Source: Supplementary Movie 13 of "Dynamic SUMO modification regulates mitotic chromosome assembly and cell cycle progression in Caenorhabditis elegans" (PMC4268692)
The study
The authors use the first mitotic division of the C. elegans embryo to examine the small protein modifier SUMO. They deplete enzymes that attach or remove SUMO by feeding worms RNAi bacteria, then film chromosomes, spindle and selected proteins in the living embryos.

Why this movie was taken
It shows an embryo depleted of the SUMO protease ULP-4, ulp-4(RNAi); Movie 12 is the wild-type counterpart. The identification rests on the file order and the caption, as no label is printed in the frames. Embryos express GFP-AIR-2 (the worm Aurora B kinase) and mCherry-H2B (histone, marking chromatin). Three panels sit side by side along the top: GFP-AIR-2 (left), mCherry-H2B (middle), merge (right; AIR-2 green, H2B red). The grey bar and black area below hold no image data. Images were taken every 10 s, 29 frames, so about 4 min 40 s in all. No clock or scale bar is printed, and the scale is not given.

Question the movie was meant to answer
Where is AIR-2 relative to the chromosomes over time when ULP-4 is depleted, and does this differ from wild type?

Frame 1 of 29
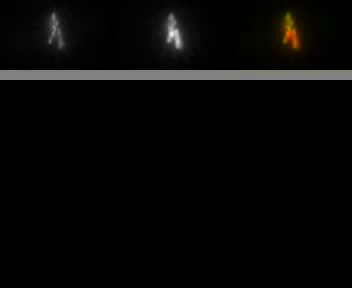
In the one-cell worm embryo, maternal and paternal chromosomes, six from each parent, come together on the first mitotic spindle. These chromosomes are holocentric: each builds kinetochore along its length rather than at one point. AIR-2 is the kinase of the chromosomal passenger complex. In normal worm divisions it sits on chromosomes, where it helps correct faulty microtubule attachments and prepares sister chromatids to separate, then moves at anaphase to the central spindle, where it supports midzone assembly and cytokinesis. SUMO attachment can change a protein's binding partners, and ULP-4 removes SUMO. Depleting it therefore tests whether AIR-2's relocation depends on SUMO being taken off, from AIR-2 itself or from its partners.

The embryo is already in mitosis, probably late prometaphase. H2B marks compact, rod-like chromosomes gathered into a narrow group that still forks at one end, so they have not settled into a single plate. The two arms could be chromosomes still congressing, or parental sets not yet fully merged; one frame cannot decide. AIR-2 follows the same forked outline, so it is chromosome-associated, with no separate spindle pool visible. Its ratio to H2B varies along the group, which may partly reflect chromosomes lying at different depths. Sister chromatids have not visibly separated.

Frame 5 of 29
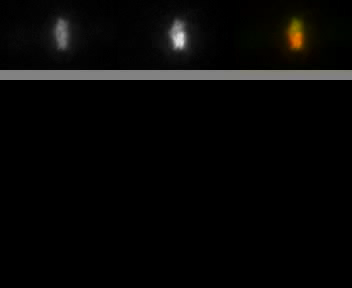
Microtubules have now gathered the chromosomes into one compact plate, so the embryo has moved from prometaphase to metaphase or nearly so. The H2B fork closes within about 10–20 s, leaving a narrow bar that shortens by about a sixth by 30 s, so congression can still be completed with ULP-4 depleted. Motors and kinetochore attachments probably bring the two arms together, though a turn of the spindle could add to the apparent closing.

In the last 10 s the bar broadens by about a quarter with little further shortening, and H2B hints at two parallel strands at one end. This could be sister chromatids beginning to part, or the plate tilting so that its face comes into view; no clear gap yet marks anaphase.

AIR-2 changes from fine strands to a broader, smoother signal but keeps the H2B outline, with no distinct midzone pool. One end of the plate has less H2B signal for the same AIR-2. This gradient is smooth and lasts from frame to frame, so compression alone does not explain it. The wild-type plate (Movie 12) shows a milder version, so it probably reflects depth or tilt rather than ULP-4 loss.

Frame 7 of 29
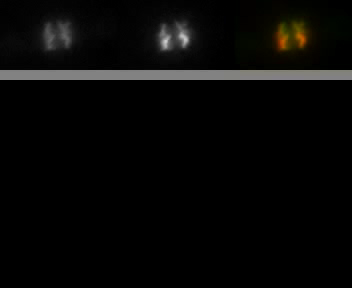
The embryo has entered anaphase: sister chromatids are separating into two sets, so the parallel strands seen earlier were the start of separation rather than plate tilt. H2B splits into two groups, still close together at the end where it is fainter, and 10 s later a gap runs along their whole length. Separase has presumably cut the cohesin holding sisters together, so ULP-4 depletion has not blocked this step. The sets part as roughly parallel bars, as expected when holocentric chromatids are pulled along their length. Spindle poles are unlabelled, so pulling toward the poles cannot be told from spindle elongation.

AIR-2 splits with the chromatin. Most still lies on the two sets, with a weak haze between them that could be early midzone protein or blur; no distinct midzone band has formed. AIR-2 looks dimmer at each point, but its total signal and its ratio to H2B hold steady. It has therefore spread over two sets rather than been lost. Anaphase is only 10–20 s old, too early to call relocation delayed.

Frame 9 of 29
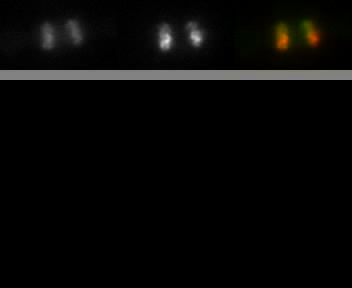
The embryo carries anaphase forward, moving its two chromatid sets steadily apart while most AIR-2 stays with them. The H2B sets widen their spacing by about 70% in 20 s, and the gap between them is dark, with no bridge or lagging chromatid visible. Sister separation therefore looks complete at this resolution, despite ULP-4 depletion. Motors and microtubule dynamics are probably pushing the sets apart from between and pulling the spindle poles outward, but unlabelled microtubules leave the shares unknown.

AIR-2 forms two chromatin-sized bars, and a faint pool with hints of fibres already links them. Midway between the sets AIR-2 reaches about a third of its chromatin level, where H2B is only about an eighth of its own, so blur does not account for it. A little AIR-2 has therefore begun to reach the central spindle. Its ratio to H2B on the sets falls only slightly, so most has not left chromatin. In the wild-type counterpart (Movie 12), about 30 s after separation AIR-2 is nearly as bright between the sets as on them. Transfer is therefore probably weak or late here, though each movie shows one embryo.

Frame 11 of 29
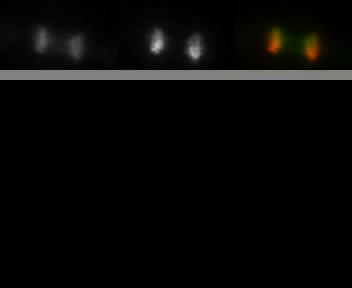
The embryo continues anaphase, and the small AIR-2 pool between the chromatid sets resolves into faint streaks, probably on central spindle microtubules, while most stays with chromatin. The streaks cross the gap where H2B is dark, so they are neither a chromatin bridge nor easily dismissed as blur. AIR-2 midway holds at about a third of its chromatin level while the gap widens, so the pool keeps pace with elongation but does not gain on chromatin. ULP-4 depletion therefore does not block all transfer. In the wild type (Movie 12), AIR-2 at this time, about 50 s into anaphase, fills the gap slightly more brightly than the sets. It is not yet a narrow band there either, so the difference is in amount. AIR-2 here also lies slightly toward the midzone on both sets. A sideways drift between exposures would shift both the same way, so partial departure is more likely, though continuing separation could contribute.

The sets move apart by a further quarter or so. The spindle axis also swings within the first 10 s, one set moving sideways far more than the other. In normal one-cell embryos, cortical dynein pulling on astral microtubules rocks the spindle, especially its posterior pole; the same forces probably act here.

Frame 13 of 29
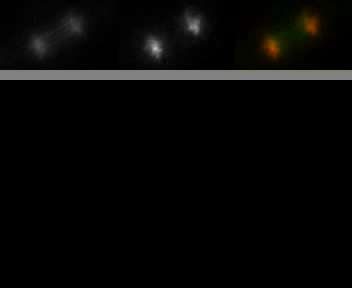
The embryo keeps elongating its anaphase spindle, and AIR-2 stands out more clearly along fine fibres between the chromatid sets. These streaks run nearly from set to set and turn with the spindle while H2B stays dark between them, which strengthens the earlier reading of AIR-2 on central spindle microtubules. AIR-2 on the sets dims by about a fifth, but H2B dims just as much and their ratio barely changes. Focus probably explains this, and release from chromatin is not shown here. AIR-2 midway is still well under half its chromatin level about 70–80 s into anaphase. In the wild type (Movie 12) it is by then about one and a half times as bright between the sets as on them. ULP-4 depletion therefore probably impairs how much AIR-2 leaves chromatin for the central spindle, even though some binds its microtubules.

The sets separate by roughly another sixth, and the axis swings about 40° in one direction over 20 s. The H2B sets turn with it, so the spindle pivots as a unit, probably under unequal cortical dynein pulling. They also look more irregular, from tilt, focus or early compaction.

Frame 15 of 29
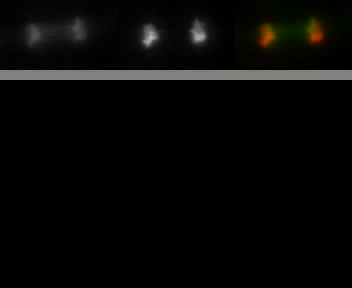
The embryo still has AIR-2 divided between two places about 90–100 s into anaphase: both chromatid sets and the microtubules spanning them. AIR-2 and H2B on the sets brighten together by about a quarter within 10 s, then both ease back, so the weakening in the last note was mostly focus. Beneath these swings the AIR-2/H2B ratio on chromatin slips by a few per cent, a first sign of slow release. Between the sets, AIR-2 changes from a few slanting fibres to a more even spread almost as wide as the sets, while H2B stays dark there. It does not concentrate midway; it is slightly dimmer there than nearer the sets. In the wild type (Movie 12) at this time AIR-2 is nearly twice as bright between the sets as on them, and its middle is beginning to stand out. ULP-4 depletion therefore probably impairs both the release of AIR-2 and its gathering, as would be expected if unremoved SUMO disturbs its partner binding. In human cells, losing the kinesin MKLP2 also leaves the complex on anaphase chromatin (PMC7337490), so failed hand-over to a carrier is one possibility.

Spindle elongation slows, adding only about a tenth to the spacing. The axis turns about 25–30°, mostly in the second 10 s, and both sets turn together, consistent with continued cortical pulling on an intact spindle.

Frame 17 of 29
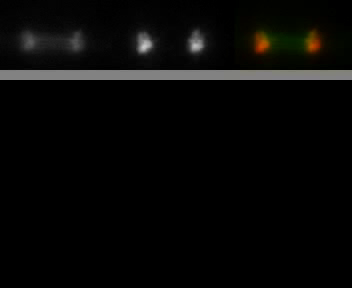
The embryo is nearing the end of fast anaphase, about 110–120 s after separation began, and AIR-2 is still spread along the central spindle rather than gathered at its middle. AIR-2 fills the space between the sets as a faint, nearly even band with hints of fibres, while H2B stays dark there. On chromatin AIR-2 falls slightly further relative to H2B, continuing the small decline of the last interval. Total AIR-2 does not drop, so slow transfer is more likely than bleaching. AIR-2 nevertheless persists on both sets, stronger on their midzone-facing sides, and midway it reaches only about 40% of its chromatin level. In the wild type (Movie 12) the balance is reversed by now, with about twice as much AIR-2 midway as on the sets and a brighter middle. This fits microtubule binding with weak release and without capture at the overlap zone.

The spindle adds only about 6% to its length, continuing to slow, but keeps rocking. One set swings sideways in the first 10 s while the other barely moves; the second then follows, largely reversing the tilt. Alternating cortical pulls on the two poles probably cause this. H2B sets look slightly rounder, perhaps from clustering, tilt or focus.

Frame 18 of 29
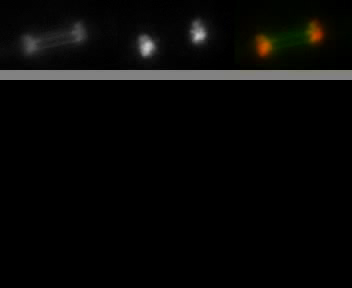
The embryo still carries AIR-2 along the whole central spindle about 120–130 s into anaphase, now visibly on separate fibres rather than in an even spread. Two or so AIR-2 streaks run nearly from set to set, with a dimmer strip between them and no H2B along them, so they are probably bundles of central spindle microtubules. Their return within 10 s suggests that the smoother distribution noted since frame 15 owed much to focus or rocking blur, not to loss of the bundles. No streak brightens at its middle, so AIR-2 still shows no sign of being captured at the overlap zone, and both chromatid sets keep AIR-2.

The spindle axis tilts about 15° as the two sets move sideways in opposite directions, one more than twice as far as the other. AIR-2 fibres tilt with them, as expected if unequal cortical pulls rock a mechanically connected spindle. Spacing grows only about 3%. The H2B sets remain compact, with no clear sign of decondensation.

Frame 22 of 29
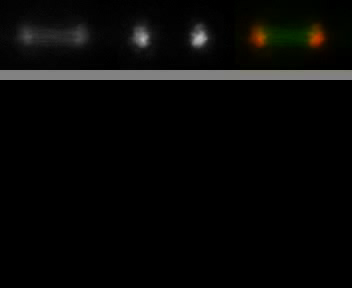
The embryo's AIR-2 is shifting in balance, with the chromatid sets standing out much less from the central spindle between them about 160–170 s into anaphase. The shift builds across the whole 40 s: AIR-2 falls by about an eighth relative to H2B on the sets, while the fibres gain slightly even though the spindle lengthens. Total AIR-2 does not fall over the interval as a whole, so this is probably slow transfer from chromatin to microtubules rather than bleaching. In the last 10 s AIR-2 and H2B on the sets dim by the same tenth, so that step is mostly focus. AIR-2 still runs nearly evenly from set to set without a central band, and midway it reaches about 60% of its chromatin level. In the wild type (Movie 12) at this time it is about two and a half times the chromatin level, with a distinct brighter middle. The AIR-2 span stays about as wide as the sets. Wild-type AIR-2 does too, so this width says nothing about furrowing.

The spindle tilts slightly further for 10 s, then swings back about 20° over the next 30 s, fastest midway. The two sets move sideways in opposite directions, one nearly twice as far as the other, so opposing cortical pulls probably continue. Spacing grows only about 8% in 40 s, and H2B stays compact, without clear decondensation.

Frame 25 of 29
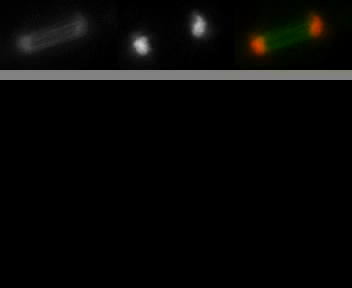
The embryo still keeps AIR-2 spread along the central spindle about 190–200 s into anaphase, with no capture at its middle. AIR-2 marks several parallel fibres running almost from set to set, and they follow the spindle's tilt without brightening or narrowing midway. In the wild type (Movie 12) AIR-2 also first covers the fibres from set to set, but by this time its middle is nearly one and a half times as bright as the flanks. The flat profile here therefore points to impaired gathering, although one embryo of each is a thin comparison. Some AIR-2 remains on both chromatid sets. It falls by several per cent relative to H2B over the interval while AIR-2 on the fibres rises by about a tenth, which continues the slow transfer noted before.

The spindle holds nearly steady for 10 s, then swings about 17° over 20 s, fastest in the first half. This time the two sets move similar distances in opposite directions, pivoting about the midzone, so opposing cortical pulls probably act on both poles. Spacing grows only about 5%, and H2B remains compact.

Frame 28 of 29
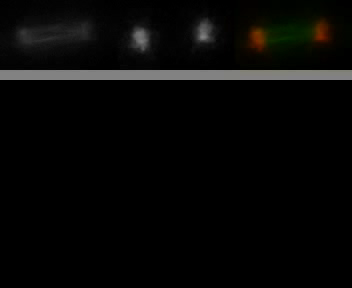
The embryo still has AIR-2 spread along parallel central spindle fibres about 220–230 s into anaphase. One AIR-2 bundle along the spindle's edge stands out for the last 20 s, first running nearly from set to set, then fading toward one end. It is not brightest midway, so it looks like a fibre coming into focus rather than overlap-zone capture. The fibres still span almost the width of the sets, without furrow-like pinching.

H2B turns dimmer, patchier and softer-edged on both sets in the last 20 s. This could be early decondensation as the embryo exits mitosis, but AIR-2 on chromatin dims too, so focus or tilt could explain both and transfer to microtubules cannot be inferred.

The spindle first shifts sideways as a unit for 10 s, then swings back about 12° as the sets move in opposite directions, so cortical pulling probably persists. Spacing grows only about 5%.

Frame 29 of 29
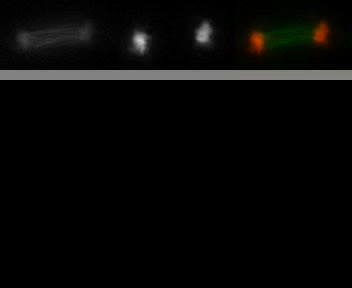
The embryo ends the movie about 230–240 s into anaphase, with AIR-2 on both chromatid sets and along the central spindle, still not gathered at its middle. AIR-2 now marks several parallel fibres of similar strength. The edge bundle no longer stands out, which supports the view that it had only come into focus.

H2B brightens and sharpens again on both sets within 10 s, so the softening in the last note was mostly focus or tilt, and early decondensation is not supported.

The spindle shifts sideways as a unit, with almost no change in tilt or spacing, so elongation has nearly stopped while cortical pulling probably continues.

Overall, this embryo congresses and separates its chromosomes, and AIR-2 moves slowly from chromatin to microtubules. Its ratio to H2B on the sets has fallen by about 40% since early anaphase, but midway it still reaches only about three quarters of its chromatin level. The wild-type embryo (Movie 12) at the same time has about three times as much AIR-2 midway as on the sets, in a compact zone that never appears here. That fits a need for ULP-4 both in releasing AIR-2 from chromatin and in concentrating it at the midzone, perhaps by removing SUMO from AIR-2 or its partners.

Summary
In the first embryonic division, microtubules align holocentric chromosomes and then separate their sister chromatids. AIR-2, the chromosomal passenger kinase, normally moves from chromosomes to the spindle midzone. Here H2B shows a forked chromosome group at 0 s closing into one plate by about 20–40 s, with AIR-2 following the chromatin. Sisters part at about 50 s and separate without visible bridges or laggards, so ULP-4 depletion spared congression and separation. Set spacing roughly doubles between 80 and 280 s, with over half the gain by 140 s, as the spindle rocks, probably under cortical pulling. A faint AIR-2 pool lies between the sets by about 80 s, then marks fibres running almost from set to set, probably microtubule bundles. AIR-2 on the sets falls slowly, by about 40% relative to H2B by 280 s, while the fibres gain, so transfer is slow rather than absent. At 280 s it still forms no compact midzone band. Loss of SUMO removal may disturb the partner binding needed for release and capture, but SUMO was not imaged here.

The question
With Movie 12 as control, the movie answers it for one embryo of each kind. In ulp-4(RNAi), AIR-2 is on chromosomes before anaphase (frame 1), mostly on the separating sets early in anaphase (frame 9), and then on both sets and along the central spindle (frames 15, 22 and 29). In wild type, AIR-2 is nearly as bright between the sets as on them 30 s after separation, against about a third here. It is about twice as bright there by 110 s (about 0.4 here) and three times by 230 s (about 0.75 here). Wild-type AIR-2 first covers the fibres evenly, then gathers at their middle from about 90–130 s; here the profile stays nearly flat. Transfer is therefore slow and midzone gathering fails within the movie. Brightness swings from focus hit both markers alike, so ratios within each movie are safer than raw levels. More embryos are needed to size the effect.

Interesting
AIR-2 binds long fibres without enrichment at their middle (frames 15–29). Microtubule binding and overlap capture may be separable steps, or the overlaps themselves may be longer. KLP-19 limits overlap in the worm midzone (PMC10634869) and is a SUMO substrate in oocytes (PMC5222697). I am confident of the pattern, less of the cause. Imaging AIR-2 with tubulin, SPD-1 and KLP-19, and testing SUMO-deficient AIR-2, would help decide.

The sets move apart faster and further than in wild type, by about a third at 230 s after separation if both movies share a scale (frames 9–29 against Movie 12). Movies 6 and 7 give a check by embryo length. About 90 s after separation the sets are a quarter of the embryo apart in ulp-4(RNAi) Movie 7, and a sixth in Movie 6, presumably a control. The central spindle normally resists cortical pulling (PMC4557309), so a weaker brake is possible. Confidence is moderate; spindle cutting or reduced pulling would test it. A furrow begins in Movie 7, so early furrowing is not abolished.

AIR-2 lies slightly toward the midzone side of both chromatid sets through most of anaphase (frames 10–29). It may mark microtubule ends beside chromatin rather than chromatin itself, though light from the fibres could pull the peak inward. Confidence is moderate to low; simultaneous super-resolution imaging with kinetochore and tubulin markers would decide.

